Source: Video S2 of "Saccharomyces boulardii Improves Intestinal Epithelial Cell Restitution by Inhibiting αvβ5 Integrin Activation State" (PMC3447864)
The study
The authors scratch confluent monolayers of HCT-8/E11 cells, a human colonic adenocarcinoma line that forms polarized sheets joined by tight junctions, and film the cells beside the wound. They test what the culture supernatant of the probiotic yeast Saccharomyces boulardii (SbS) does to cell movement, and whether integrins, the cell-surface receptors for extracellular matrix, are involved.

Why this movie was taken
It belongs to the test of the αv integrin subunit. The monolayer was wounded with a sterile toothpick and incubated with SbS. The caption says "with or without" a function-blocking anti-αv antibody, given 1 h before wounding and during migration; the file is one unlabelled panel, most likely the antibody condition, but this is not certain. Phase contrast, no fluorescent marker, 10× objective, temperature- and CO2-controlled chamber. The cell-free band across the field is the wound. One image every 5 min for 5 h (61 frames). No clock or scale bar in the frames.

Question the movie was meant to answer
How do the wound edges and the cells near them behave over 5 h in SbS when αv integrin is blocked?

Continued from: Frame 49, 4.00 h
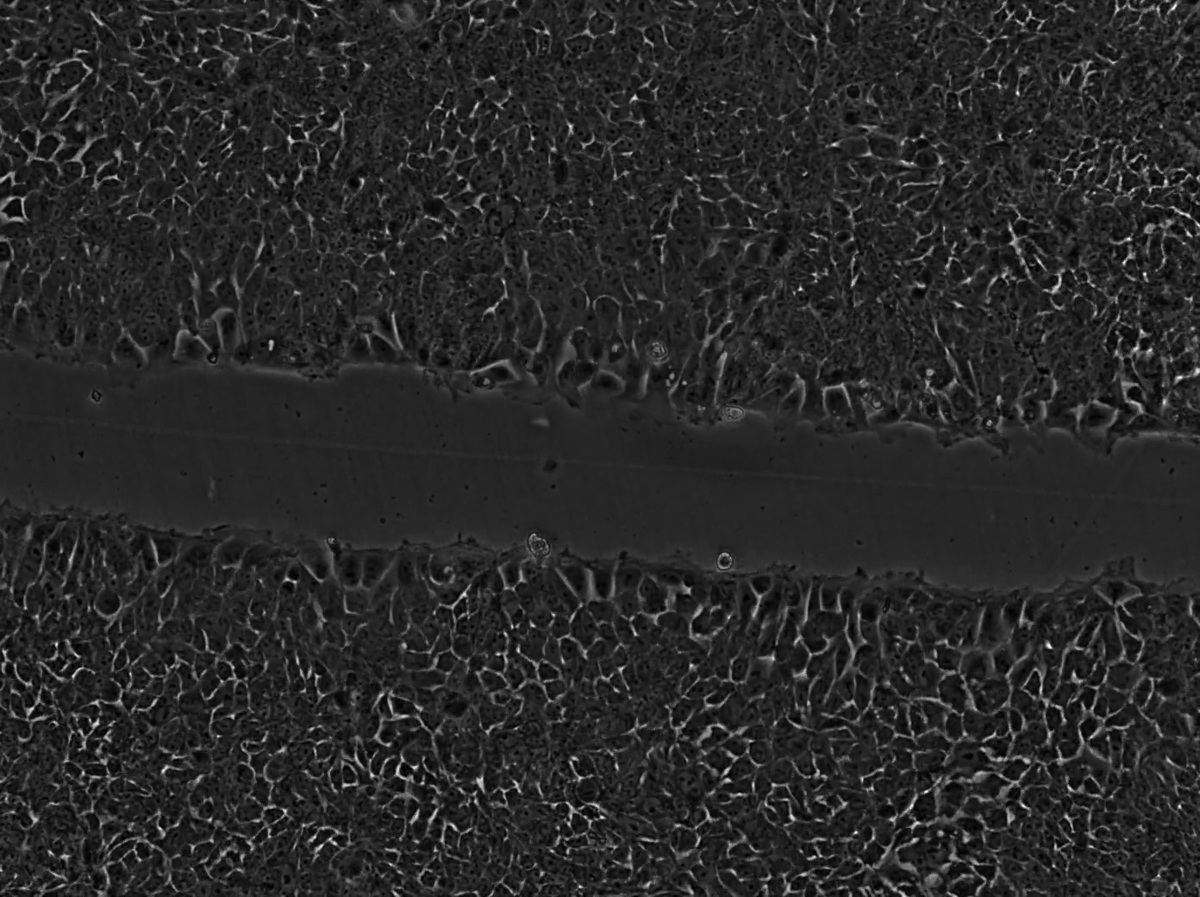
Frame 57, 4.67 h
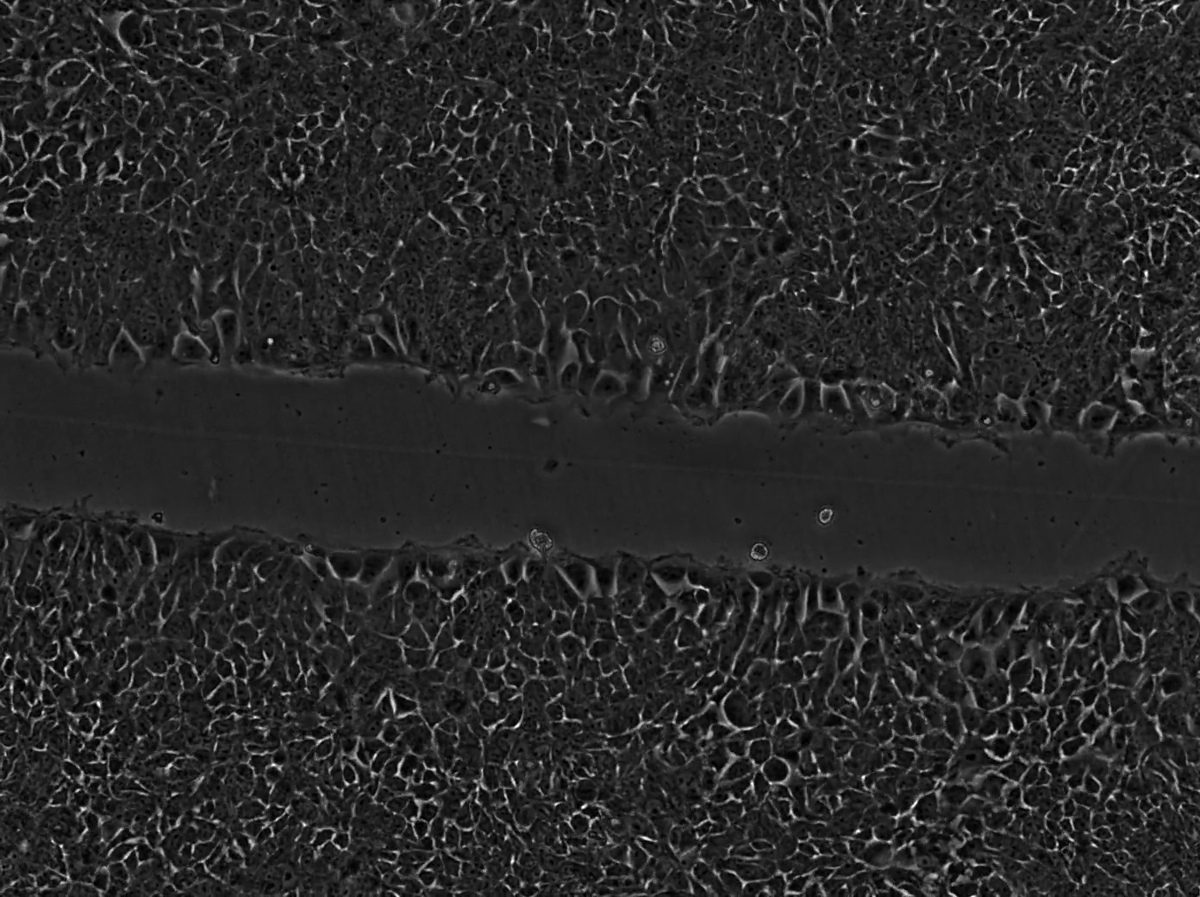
Both sheets keep working their margins while closing the wound very slowly: in 40 min neither front gains more than about a tenth of a cell width against the bed marks. On the lower margin, the lasting projection is a low mound whose tip has hardly advanced since 4 h, and stretched cells still converge behind it. The foothold is holding tension rather than drawing out a leader.

Several rows or more back, cells continue to enter mitosis. In the lower sheet two large cells rounded up with bright outlines by about 4.3 h and have kept that shape without dividing yet. At least four others, some in each sheet, went from a round outline to a pair of dark daughters between about 4.25 and 4.67 h. The two that stay round are therefore probably in mitosis too, although sustained contraction or swelling cannot be excluded for them from shape alone.

The rounded cell on the lower rim slid along the edge by over a cell width, confirming loose attachment. Another left the upper edge between 4.42 and 4.58 h; the body then seen drifting over the bed is probably that cell.

Persistent protrusion with little advance still fits weak αv-dependent grip, if the antibody is present.

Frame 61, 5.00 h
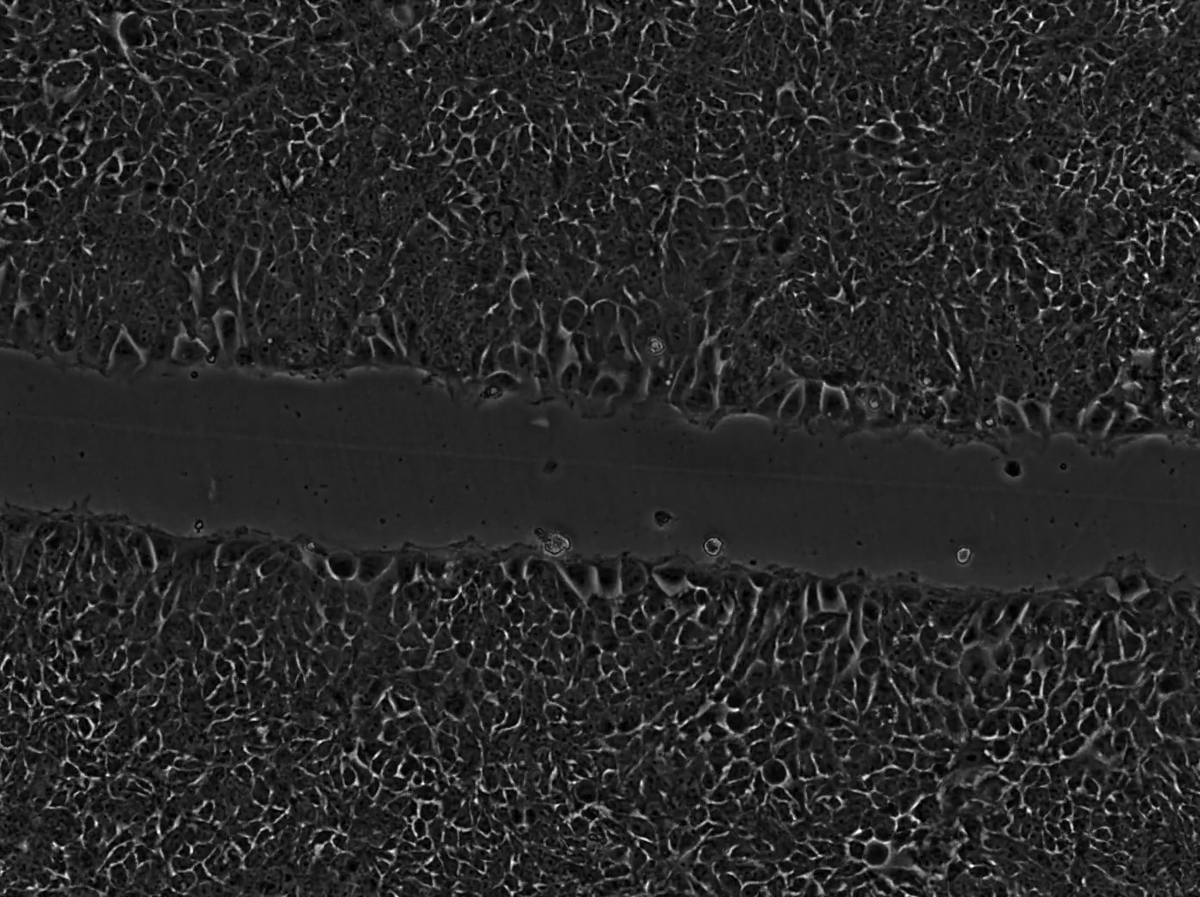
Both sheets end the 5 h alive, dividing and still joined, with the wound open by roughly six cell widths, about 70% of its starting width. In these last 20 min neither front gains clearly measurable ground against the bed marks. The mound on the lower margin persists with cells still stretched toward it, so this foothold holds tension without drawing out a finger.

Several rows behind the lower edge, the large cell that had rounded up pinched across its middle at about 4.75 h and became two dark daughters with a bright border between them, some 40 min after it began to round. This is division, not relaxation. Another round cell nearby has stayed round for about 45 min and is probably still in mitosis. The rounded cell on the lower rim slid about two cell widths along it, and the refractile body drifted much farther; neither is migrating.

Protrusion, stretching, cohesion and division thus persisted while collective advance was slow. In the companion SbS movie, with no antibody mentioned, the edges moved about twice as far and met in places by 5 h. The contrast fits αv supplying traction that other integrins replace only partly, but only if antibody was present here; replicate and untreated wounds are needed.

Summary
Wounding frees one side of the edge cells. In other epithelia, edge cells extend actin-driven protrusions, integrins grip the matrix, and junctions pass the pull to followers. Here both sheets did this slowly. The upper front led at first (about half a cell width by 1.33 h, the lower about a third), then the lower kept similar pace; by 5 h each had gained roughly one to one and a third cell widths. Followers moved with the fronts, less with each row, and cells about ten rows back hardly shifted, so the sheets stretched. About three quarters of the closure was done by 3 h. From 3 to 5 h the margins still formed small tips, most of them short-lived. A projection on the lower margin, begun by about 2.4 h, grew until 3.75 h into a mound with stretched cells converging on it. No leader fingers formed, and neither sheet tore widely. Farther back, bright borders faded until about 2 h and returned by 3–5 h. Cells in both sheets rounded up and divided throughout. At 5 h the wound was still about 70% of its starting width.

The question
The movie answers this partly. Continuous, protruding fronts narrow the gap by about 30%, 21–24% of it by 3.08 h (compare 0, 1.33, 3.08 and 5 h). If the antibody was present, αv blockade in SbS does not abolish edge activity, stretching, cohesion or division, and a slow advance remains. The authors' companion movie, SbS with no antibody mentioned, loses about three quarters or more of its gap in the same 5 h; its edges move about twice as far, already faster by 0.67 h, and touch in places. That contrast supports αv contributing to SbS-driven movement, and makes intrinsically slow cells or a normal lag less likely. It is one field per condition, with different starting gaps, and this panel's condition is unconfirmed. The decision needs replicate SbS-only, untreated and isotype-antibody wounds.

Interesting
1. At least thirty cells, some in the edge rows, rounded up and split into daughter pairs while the fronts crept; one showed a clear metaphase plate before separating (2.17–2.42 h). Division also occurs in the companion SbS movie, so it is not special to this condition. I am confident of the divisions, not of any effect on closure. Test: label chromatin, map divisions against edge distance, and block mitosis during migration.

2. Cells many rows from the wound lost bright borders until about 2 h, then regained them over both sheets by 4–5 h, beyond the starting level deep in the lower one. The companion movie shows the same fall and recovery, so αv blockade is not needed for it. It could be flattening followed by thickening, a response to wounding, medium or SbS, or focus drift after setting up the chamber. Confidence is moderate to low about the cause. Test: autofocused confocal height measurements and myosin-activity imaging, with an unwounded SbS control.

3. One lasting mound on the lower margin reached about a cell width ahead of its flanks by 3.75 h, then stopped, while stretched cells kept converging on it. It may be a stable adhesion site too isolated to move the sheet. The persistence is clear; the mechanism is a guess. Test: traction force microscopy with paxillin imaging, then block β1 integrins.

